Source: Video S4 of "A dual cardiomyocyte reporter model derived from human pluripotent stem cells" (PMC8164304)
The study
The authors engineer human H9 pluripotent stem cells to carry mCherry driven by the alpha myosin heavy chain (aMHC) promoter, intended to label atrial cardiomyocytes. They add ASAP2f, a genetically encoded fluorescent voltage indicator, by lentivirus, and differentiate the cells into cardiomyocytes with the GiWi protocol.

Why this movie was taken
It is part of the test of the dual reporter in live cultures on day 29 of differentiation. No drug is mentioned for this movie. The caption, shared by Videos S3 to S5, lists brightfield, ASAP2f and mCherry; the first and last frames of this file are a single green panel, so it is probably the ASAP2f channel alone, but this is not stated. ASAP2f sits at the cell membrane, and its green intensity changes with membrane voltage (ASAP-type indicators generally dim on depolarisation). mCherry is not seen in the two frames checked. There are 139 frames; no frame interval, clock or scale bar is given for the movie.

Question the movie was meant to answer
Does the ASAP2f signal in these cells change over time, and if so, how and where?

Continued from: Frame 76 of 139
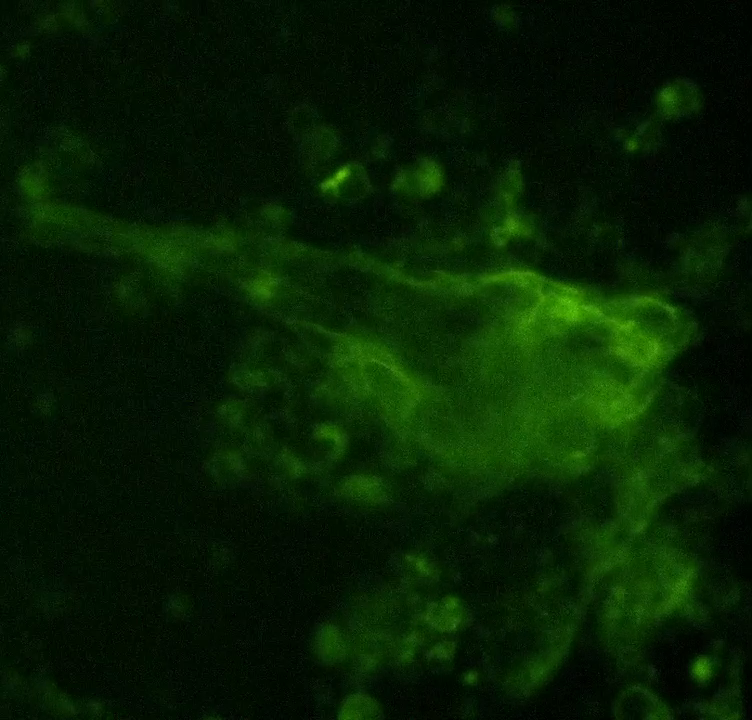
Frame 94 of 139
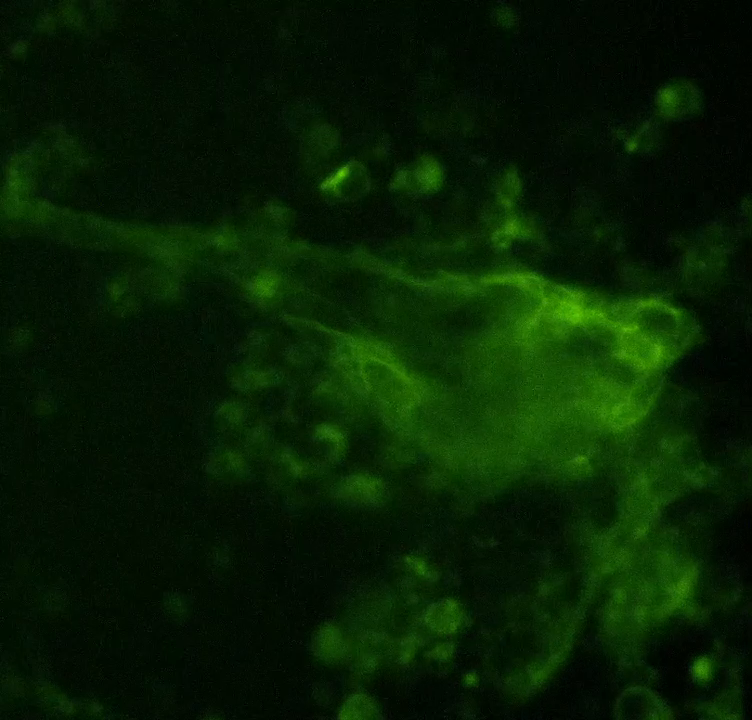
The cardiomyocytes finish relaxing and return to rest. The bright spot at the base of the extension has nearly settled by frame 76, while the tip travels outward until about frame 82 and then holds through frame 94. As after the first beat, the extension therefore re-lengthens last, which fits elastic tension restoring length as the remaining cross-bridges detach. Recovery takes about 13–16 frames from the onset at 66, against about 12 before, in keeping with this beat's longer ASAP2f dimming.

With movement over, ASAP2f gives a cleaner comparison. The cluster's interior, upper edge and far end settle by about frames 80–86 at roughly 2% above their level just before the beat, whereas nearby rounded cells show no such gain. A reset after firing, in tissue back at rest, fits repolarisation to a more negative voltage and reverses the slow decline that preceded the beat; bleaching alone cannot brighten the cluster. By frame 94 the signal is easing down again, smoothly and without a distinct dip, probably the start of another diastolic depolarisation. The extension thins and dims as it lengthens, so its brightness at frame 74 still came largely from its shape.

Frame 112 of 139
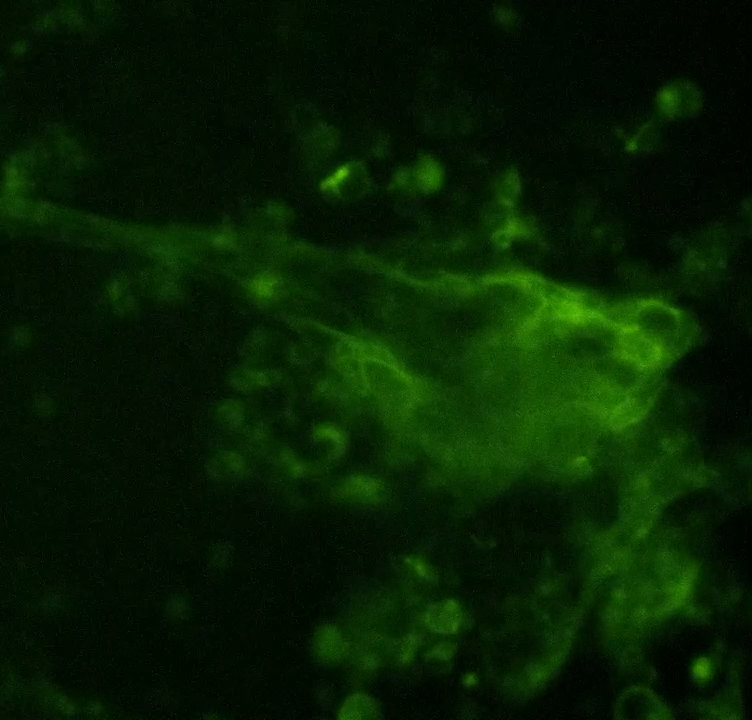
The cardiomyocytes stay mechanically at rest, now 46 frames after their second contraction began. The extension's tip, the bright spot at its base and the edges of the cluster hold their places, and a beat as long as the earlier two, about 12 to 16 frames, would have shown. The first two beats began 52 frames apart, so a regular pacemaker would bring the next contraction near frame 118. A clear departure from that would point to an irregular rhythm or impulses arriving unevenly from elsewhere.

ASAP2f in the cluster declines steadily beneath its flicker, by about 3% between frames 94 and 112, as it did in the previous pause. The repetition after a reset strengthens the view that much of it is slow diastolic depolarisation, since bleaching would simply continue from the earlier level. Some of the fall is probably bleaching all the same, because rounded cells fade a little too. In blue light ASAP2f can also lose fluorescence reversibly (PMC5987426), but under steady illumination that would not be expected to recover with each beat.

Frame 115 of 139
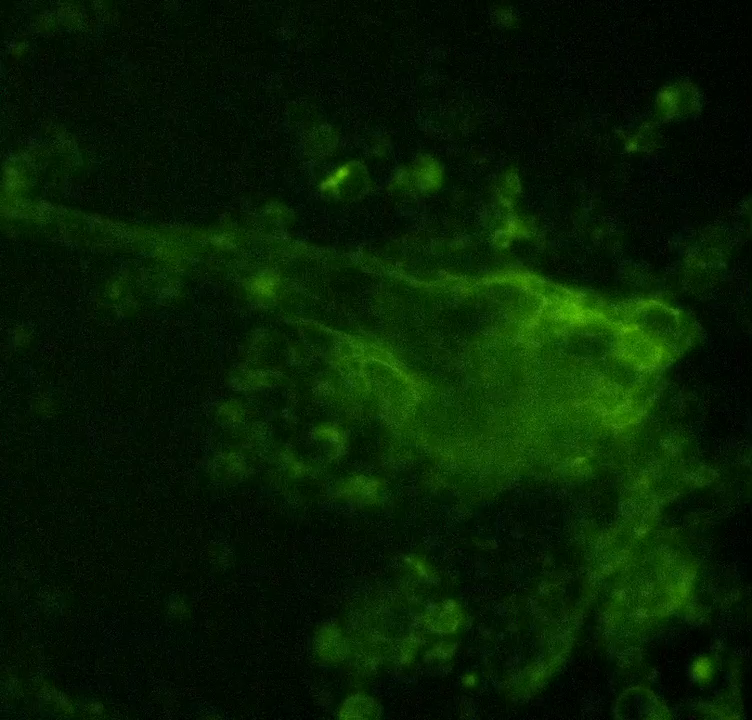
The cardiomyocytes are probably starting to fire again, though they have not yet shortened. ASAP2f in the cluster's interior steps down over frames 113, 114 and 115, ending about 2.5% below frame 112, faster than the slow decline before it. The upper edge and far end dim with it. The tip, the bright spot at the base and the cluster's edges all stay in place, so shortening, thickening or a shift in focus does not readily explain the drop, and several bright rounded cells nearby change less.

This resembles frames 63–65, just before the second contraction, and comes 50 frames after frame 65, close to the 52 frames between the first two beats. A membrane reaching threshold, whose calcium release has not yet engaged the myofilaments, would fit both the dimming and the stillness. The drop is smaller than at frame 65 but well beyond the flicker at rest, and a similar small fall also preceded the first beat. Contraction within the next frame or two would make three of three.

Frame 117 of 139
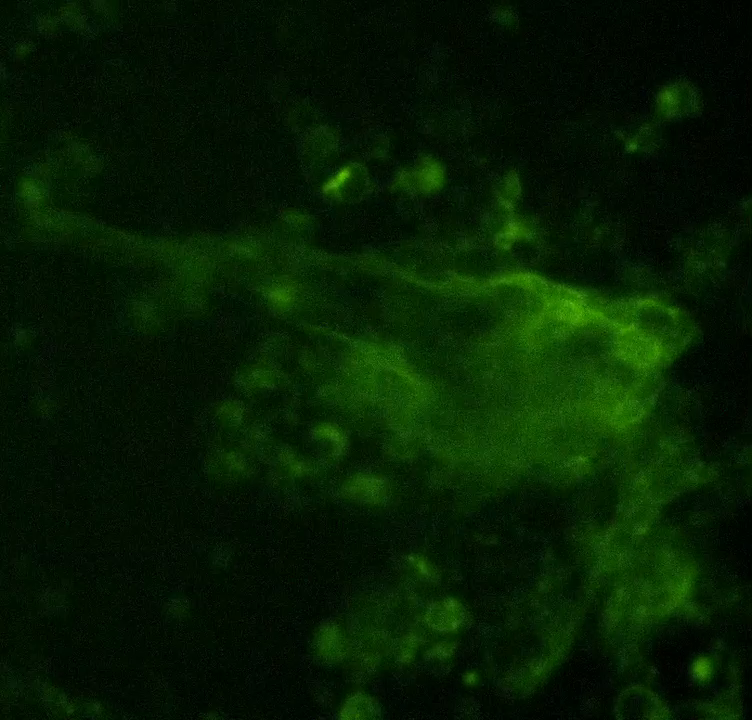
The cardiomyocytes contract for a third time, after dimming that a voltage signal would predict. Shortening starts gently at frame 116, 50 frames after the second beat began and close to the earlier 52, then speeds up by 117, which fits a fairly regular pacemaker, whether in these cells or upstream. The extension's tip and the bright spot at its base move inward and slightly downward by similar amounts, so the early pull is again mostly towing. The middle of the extension and the rounded cell beneath it travel farther, so it also bows; the cluster's far end stays fixed.

The gentle start exposes the electrical step clearly. At frame 116 ASAP2f drops by a further 6–7% across the cluster's interior, upper edge and far end, although the extension has barely begun to move and the far end has hardly shifted. By 117 it is lower still in the interior and far end. The fall is therefore mostly complete while the pull is only beginning, as expected if an action potential spreads through the cluster within about a frame and calcium release then engages the myofilaments. Dimming has now led movement in all three beats, which makes depolarisation much the best explanation.

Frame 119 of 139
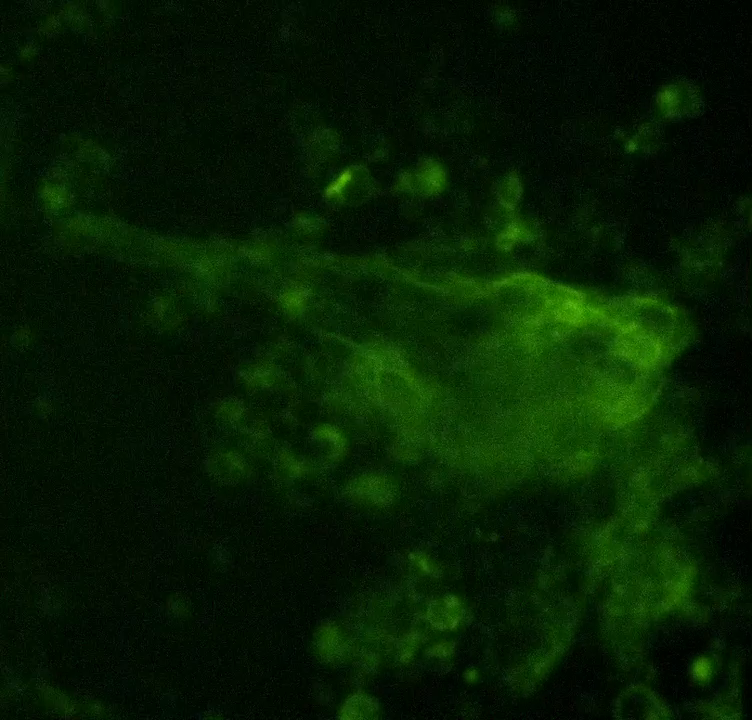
The cardiomyocytes reach, or nearly reach, peak contraction, with the extension now shortening as well as being towed. Most of the inward movement comes in the step to frame 118; by 119 the bright spot at the base has stopped or begun a slight recoil, while the tip creeps in a little farther. Over the interval the tip travels farther than the base, so the towing I described at 117 covers only the early pull. The middle of the extension and the rounded cell beneath it swing back upward, easing the bow. The cluster's far end stays anchored.

The stall comes about three frames after onset, much as in the earlier beats. Cross-bridge force is probably now balanced by elastic load, with calcium starting to be cleared.

ASAP2f in the cluster has passed its trough: the interior, upper edge and far end regain about 3–4% between frames 117 and 119, while the tissue is still being pulled in. Recovery that starts before relaxation is hard to explain as tissue simply moving back, and fits early repolarisation, although thickening could add to it. The outer extension also looks stronger, but it is shorter and thicker.

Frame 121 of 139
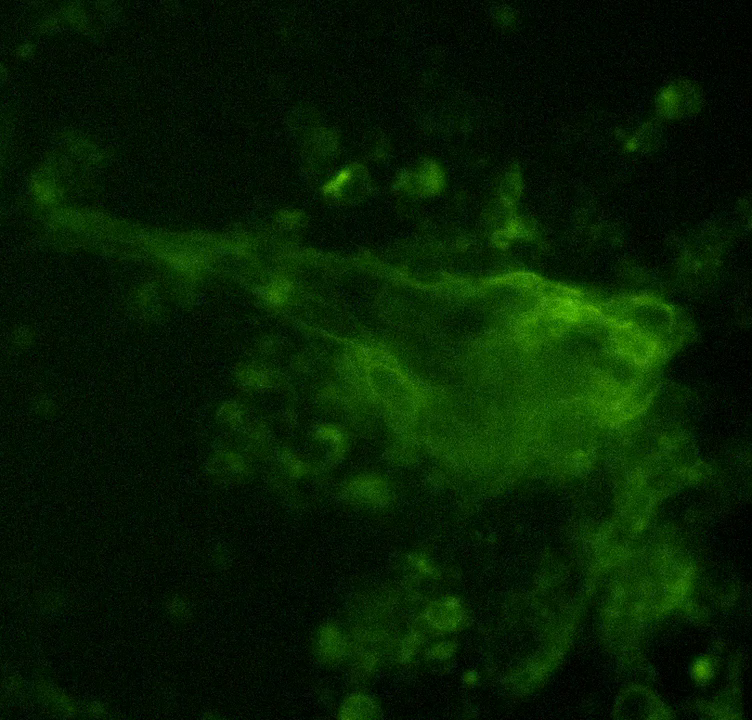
The cardiomyocytes now relax, and recoil again starts on the cluster side before reaching the tip. In the step to frame 120 the bright spot at the extension's base and the middle of the extension move outward while the tip barely stirs; by 121 the tip has joined them. The extension is therefore still somewhat compressed. The strand behind the bright spot is drawn out and straighter, while the cluster's far end stays fixed, so much of the lengthening lies between them. Calcium is probably being cleared, releasing cross-bridges and letting elastic tension restore length.

The tip is moving out about five frames after onset, much as in the first beat, whereas in the second it had barely started after eight. Relaxation timing thus seems to vary between beats, unless frame spacing is uneven.

ASAP2f in the cluster's interior brightens slightly at 120 and strongly at 121, regaining about half of its remaining loss, and the upper edge and far end rise by 121 too. This fits the fast phase of repolarisation, as potassium currents overcome a waning calcium current. The tissue is moving back and the image sharpens at 121, so part of the rise may not be voltage.

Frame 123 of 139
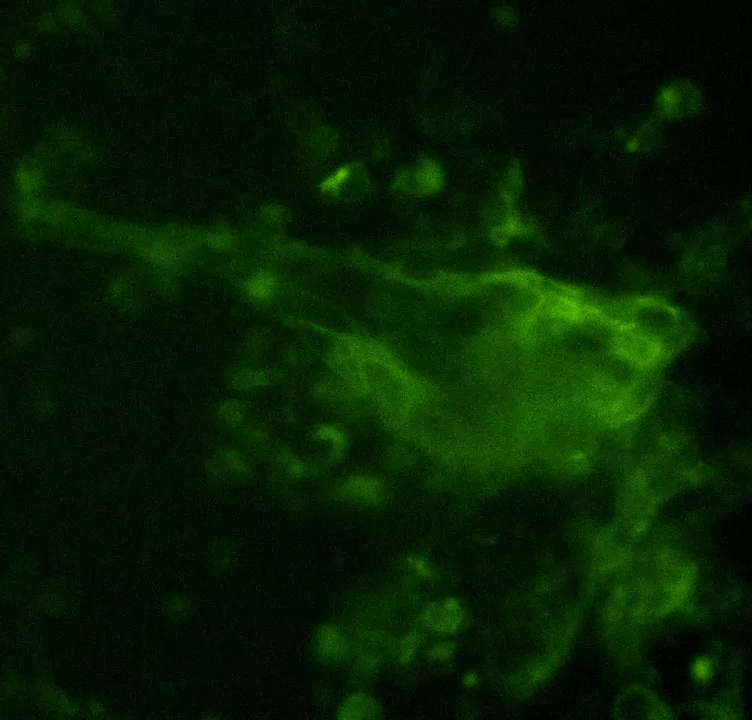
The cardiomyocytes keep relaxing, with the cluster doing most of the lengthening. The extension's tip and the bright spot at its base end up displaced outward by similar amounts, so the extension keeps nearly the same length and is mainly carried. The timing differs, though: the base moves most in the step to frame 122 and then slows, while the tip keeps a steady pace. The middle of the extension and the rounded cell beneath it travel farthest. The near, lower edge of the cluster follows outward, but its far end stays anchored.

The slowing base suggests that the cluster's stored elastic tension is running down as calcium falls and cross-bridges detach. Seven frames after onset, this beat is at or slightly beyond the stage the first had reached at frame 21, whereas the second was later, so the second now looks like the slower exception.

ASAP2f completes most of its recovery: the interior and upper edge pass their level before the beat by frame 122, and the far end rises toward it. A shared return soon after a shared drop fits repolarisation of the cluster. The membrane signal was also shorter in this beat, about 5 frames at half its depth against about 8 in the second, so a shorter action potential may explain the quicker relaxation.

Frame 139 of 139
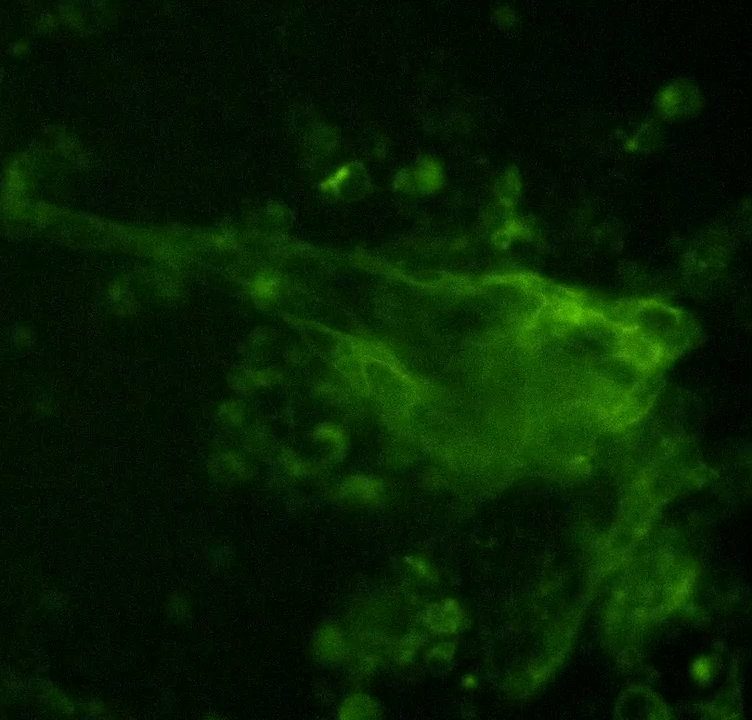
The cardiomyocytes finish relaxing and return to rest, and the extension again re-lengthens last. Its tip keeps travelling outward, slowing until about frames 128–131, then holds. The bright spot at its base settles slightly back toward the cluster by frame 126, probably because elastic recoil had carried it a little too far. The extension therefore stretches and thins between them, fitting tension restoring length as calcium nears diastolic levels and the last cross-bridges detach. Recovery takes about 12–15 frames from onset at 116. The second beat remains the slowest, both in how long the base stayed pulled in and in how long ASAP2f stayed dim.

No new beat starts, as expected if the roughly 50-frame rhythm holds. With movement over, ASAP2f in the cluster settles about 2–3% above its level before the beat, a gain that rounded cells do not share, then eases down again by frame 139. This is the third such reset, fitting repolarisation followed by slow diastolic depolarisation. Overall, the cluster gives a repeatable voltage-like cycle: slow decline, sharp drop before the pull, and recovery. The extension's larger swings mostly follow its shape. A voltage-insensitive label recorded at the same time would be needed to measure the voltage part exactly.

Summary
These stem cell-derived cardiomyocytes form a many-celled cluster, anchored at its far end, with a long extension. They fire and contract three times without any stated stimulus, with shortening starting at frames 14, 66 and 116, so beats come 52 and 50 frames apart. In heart muscle generally, depolarisation admits calcium, myofilaments shorten, and calcium clearance lets them relax; calcium itself is not measured here.

Between beats the tissue is still, while ASAP2f in the cluster slowly declines. It then drops sharply across the cluster, starting before movement. The pull tows the extension toward the cluster and peaks around frames 16–17, 69–71 and 118–119, by which time the extension has also shortened, actively or by compression. ASAP2f recovers as the tissue relaxes; the extension's base recoils before its tip, and the extension re-lengthens last. Recovery of shape takes about 12–16 frames from onset, and the tissue returns to nearly the same resting shape each time. No frame interval is given, so the beat rate is unknown.

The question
Yes. ASAP2f changes with every beat across the whole cluster, in a way that fits membrane voltage. The interior dims by about 10–12% (background subtracted) and recovers by about frames 21, 76 and 122. Dimming begins in still tissue, by 2–5% over frames 12–13, 63–65 and 113–115, and its half-fall leads the half-pull by about 0.4 to 1.4 frames. At frame 116 most of the drop is complete while the extension has hardly moved. After each beat, with the tissue at rest, the cluster settles about 2% above its pre-beat level, which bleaching cannot explain; rounded cells do not share this reset.

Movement still matters. Allowing for displacement, roughly 4–7% of the dimming remains, and thickness and focus are not fully removed. In a separate recording of what appears to be the same cluster, mCherry in the interior rises by about 2% during beats rather than dimming, so contraction alone is an unlikely cause; mCherry is not a membrane label and was not recorded at the same time. ASAP3, a related sensor, dims by nearly half in beating stem cell-derived cardiomyocytes (PMC8901740). The smaller change here probably reflects a different sensor, out-of-focus light and limited frame rate. In the extension, swings of about 20% mostly follow position and thickness. ASAP2f thus reports the cluster's electrical cycle qualitatively, but not in millivolts.

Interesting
First, the cluster's ASAP2f declines by about 3% in each full pause and resets after the beat. I think much of this is diastolic depolarisation, since weak inward-rectifier current favours automaticity in such cells (PMC3396384), but bleaching contributes. The nearly even beats suggest a steady pacemaker, local or upstream. Patch clamp or an If blocker such as ivabradine would test this.

Second, the second beat is longest in both signals: dimming lasts about 6, 8 and 5 frames at half depth, and the pull follows the same order. Longer action potentials may prolong contraction, but three beats and unknown frame timing make this tentative. Timed recordings with calcium imaging would help. Separately, the base always recoils before the tip, and whether the extension contracts itself or is compressed could be tested by laser-cutting its outer attachment.

Third, some rounded cells carry ASAP2f yet barely move and show no clear dimming, while groups beside the cluster dim weakly and later, perhaps through movement or stray light. They may be non-cardiomyocytes, dying cells or poorly coupled cardiomyocytes. Troponin T and connexin 43 staining, a viability dye and dye-transfer assays would help.

